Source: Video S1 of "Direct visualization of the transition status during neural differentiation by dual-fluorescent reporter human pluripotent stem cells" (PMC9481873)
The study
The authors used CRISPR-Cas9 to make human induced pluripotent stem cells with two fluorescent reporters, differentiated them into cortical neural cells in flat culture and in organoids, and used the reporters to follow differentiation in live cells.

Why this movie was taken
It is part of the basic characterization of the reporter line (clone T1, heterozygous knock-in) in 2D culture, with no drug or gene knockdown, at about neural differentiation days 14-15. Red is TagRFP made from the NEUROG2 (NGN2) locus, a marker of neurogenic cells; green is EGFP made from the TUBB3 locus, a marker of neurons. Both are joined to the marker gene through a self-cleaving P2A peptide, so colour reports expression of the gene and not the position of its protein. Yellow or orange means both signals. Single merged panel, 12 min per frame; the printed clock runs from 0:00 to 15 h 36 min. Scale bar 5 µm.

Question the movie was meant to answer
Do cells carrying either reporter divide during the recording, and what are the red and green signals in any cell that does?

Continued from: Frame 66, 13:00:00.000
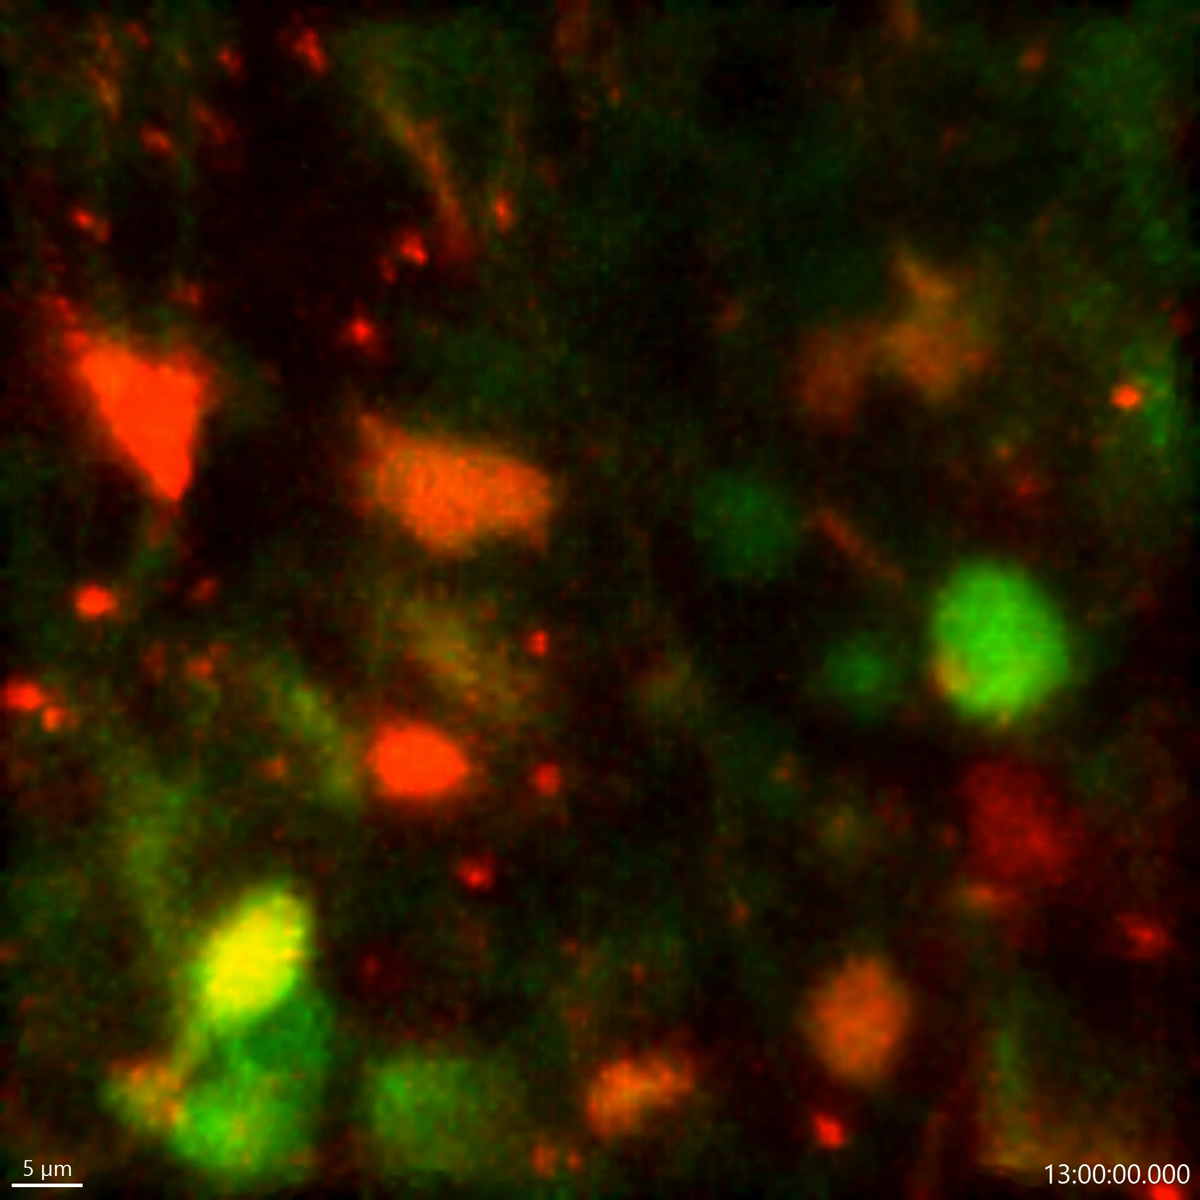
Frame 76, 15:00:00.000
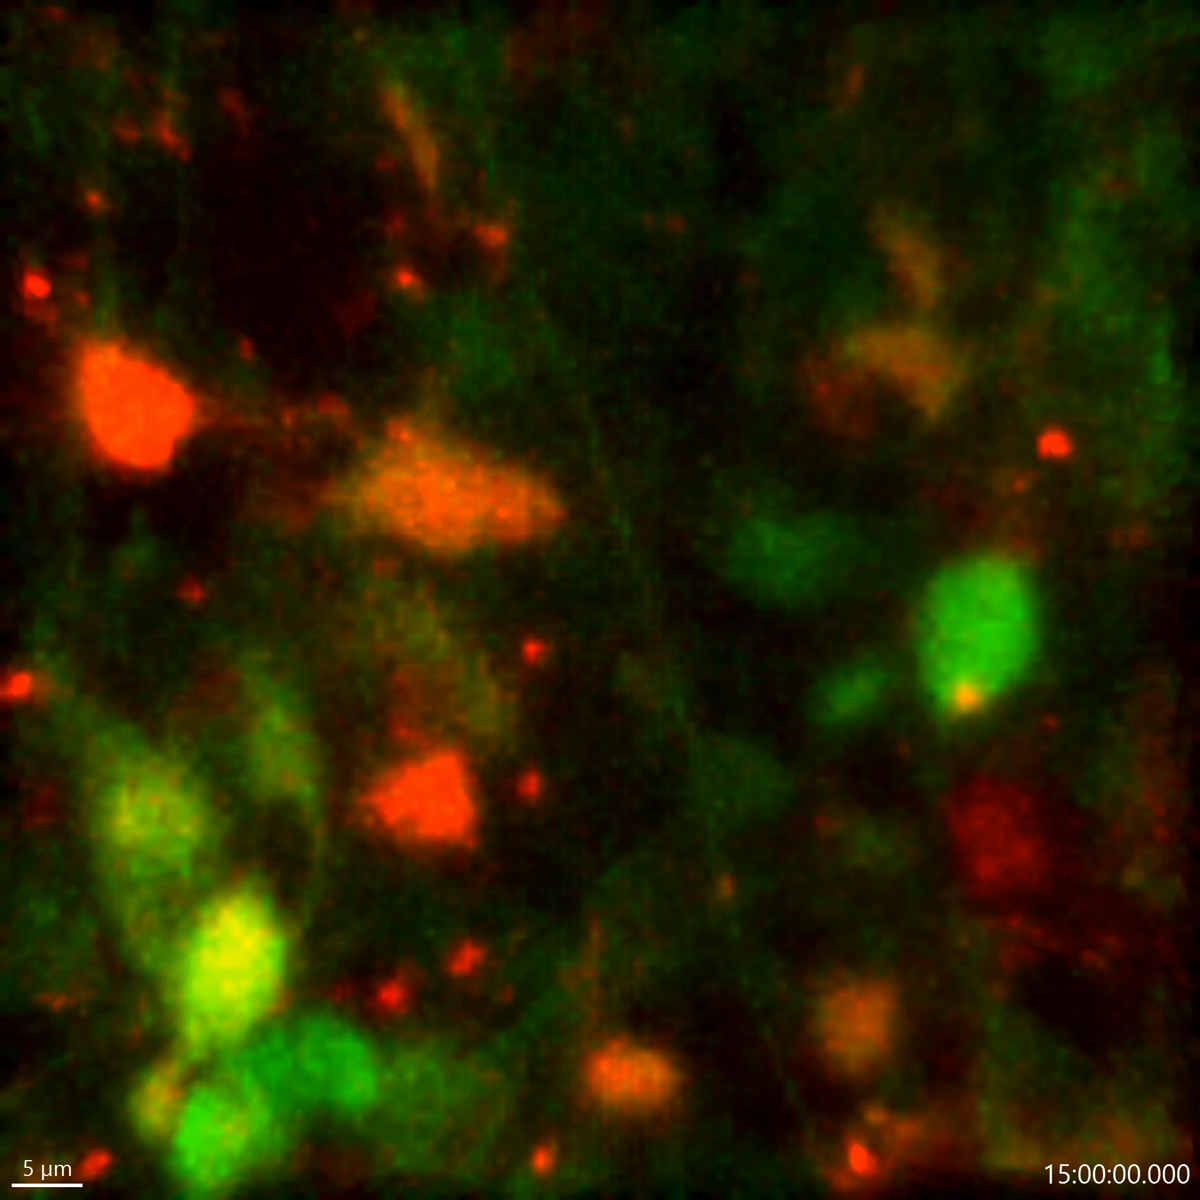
The neurogenic cells keep repolarizing, and no second division appears. The TagRFP-dominated neighbour abandons the process I described: by 13:24-13:36 its taper has swung toward the dividing cell's progeny, then it shortens until the soma is compact by 14:24. The cell is probably still testing directions rather than following one stable leading process.

The progeny's body lengthens to about 16 µm, and from 14:12 a fine strand carrying TagRFP rises from its upper side, probably the start of a process. From 14:24 its end nearer this neighbour carries more EGFP than the other, with a slight notch between. Two overlapping daughters could explain this, but so could an EGFP-positive cell behind one daughter, so TUBB3 asymmetry remains unproven.

The central TagRFP-dominated cell nearly vanishes by 13:36-14:00 and is bright again by 14:24, too fast for reporter loss and resynthesis, so movement in depth is likeliest.

In the column, the round EGFP-dominated cell relaxes into an oval without dividing, further weakening mitosis. Its TagRFP-rich spot travels with it, favouring a lysosome over debris. Below the bright double-positive cell, two already separate EGFP-dominated bodies slide apart.

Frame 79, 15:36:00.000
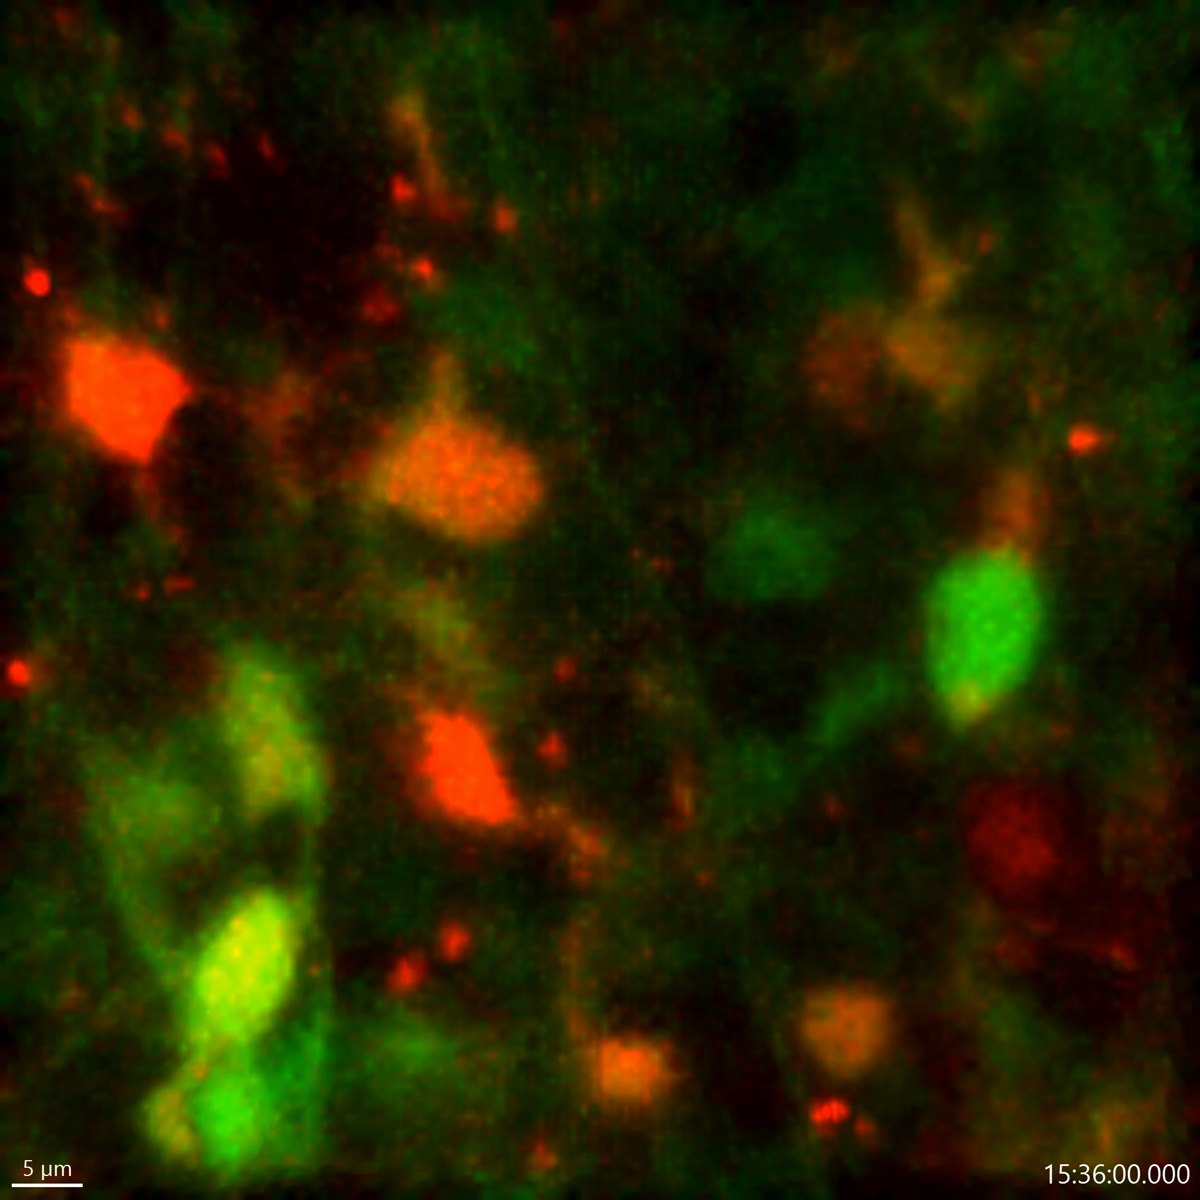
The recording ends with neurogenic cells still repolarizing and no second division. The dividing cell's progeny shortens from about 16 to 12 µm as the fine strand on its upper side thickens into a process, with a peaked base at 15:12 and a distinct stalk by 15:36. The notch disappears, but the end nearer the neighbour still carries more EGFP relative to TagRFP than the other. Two overlapping daughters, or an EGFP-positive cell behind one of them, would both still fit; the second daughter remains unaccounted for.

The neighbour tapers at 15:12, then again extends a thin process on the side it had used at 12:24-13:00, returning to a direction it had abandoned. The central TagRFP-dominated cell rounds, then narrows by 15:24 as a process appears at its lower end. Both probably reflect cytoskeletal repolarization. A weaker double-positive cell brightens above a long strand, probably moving into focus.

Across 15.6 hours, the one clear division involved strong TagRFP with weak EGFP. So expression of NEUROG2, with TUBB3 already on at a low level, does not immediately preclude mitosis; no EGFP-dominated cell visibly divided, though this small field cannot show that none can.

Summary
This culture is crossing from progenitor to neuron. From other work, NEUROG2 activates neuronal genes and favours cell-cycle exit, with neuronal tubulin TUBB3 following. Cells along that route coexist here: TagRFP-dominated, double-positive and EGFP-dominated, the last often with thin processes. By 2:12 total EGFP roughly halves while total TagRFP hardly changes, as EGFP-rich somata and neurites fade and TagRFP-dominated cells sharpen. That is probably movement in depth, not a change in expression.

Most cells repolarized rather than divided. One EGFP-dominated neuron's soma moved about 7 µm along its process (5:12-6:36), fitting somal translocation. A large TagRFP-dominated cell with weak EGFP rounded by 7:36 and had divided by 8:12. Its daughters spread by 8:48, touched or overlapped by 9:12, looked partly distinct at 11:00, and appeared as one body from 12:24, which extended a process from about 14:12. Neighbouring TagRFP-dominated cells repeatedly extended and withdrew processes. No second division was seen.

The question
Yes: one reporter-positive cell divided. It carried strong TagRFP with weaker EGFP, and both daughters inherited nearly the same mixture. The key frames are 7:36-8:00 (rounded mother) and 8:12 (two separated, similar-sized daughters). The EGFP is real: it outlines the mother and both daughters by itself, its ratio to TagRFP stays near 0.3 on the display scale from 2:36 to division, and a neighbour with brighter TagRFP has less of it, which rules out simple leakage between channels. So NEUROG2 and, at a low level, TUBB3 had both been switched on before mitosis. Ongoing transcription of either gene is unproven because the reporters persist, and so is completed abscission, since the daughters later merged visually. No EGFP-dominated cell visibly divided, but one small field cannot exclude it. In Xenopus and mammalian cells, cell-cycle kinases phosphorylate NEUROG2 and limit its drive to cell-cycle exit [PMC6206610], which could let a NEUROG2-positive cell divide.

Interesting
1. The daughters reunite visually soon after cleavage. Overlap is likeliest; a lasting bridge or re-fusion into a binucleate cell is possible. Their joint visible area falls from about 150 to 100 µm² between 9:00 and 9:36, so part of the pair may have left the imaged plane. Confidence is low. Z-stacks with membrane and histone markers would decide, and bleaching one daughter's TagRFP would test for shared cytoplasm.

2. The TagRFP-dominated neighbour of the dividing cell gains little EGFP from 2:12 to 15:36, although it dims near the field edge at about 7:00-9:00, so its identity there is less certain. In another movie of this study, a TagRFP-dominated cell roughly triples its EGFP/TagRFP ratio over a similar time. NEUROG2-positive cells may therefore pause for different times before strong TUBB3 expression. Confidence is moderate for the difference and low for the cause, since stable, partly saturated TagRFP hides NEUROG2 dynamics. A destabilized NEUROG2 reporter, a cell-cycle reporter and longer tracking would test it.

3. The TagRFP-dominated neighbour changes the direction of its process and then returns to an earlier one (12:24-15:36). This resembles the multipolar stage of migration; in mouse cortex, NEUROG2 acts through Rnd2 to move neurons from multipolar to bipolar [PMC3383999]. Confidence is moderate for the behaviour and low for the mechanism. If it applies here, RND2 knockdown should prolong the searching, which membrane imaging in 3D would show.

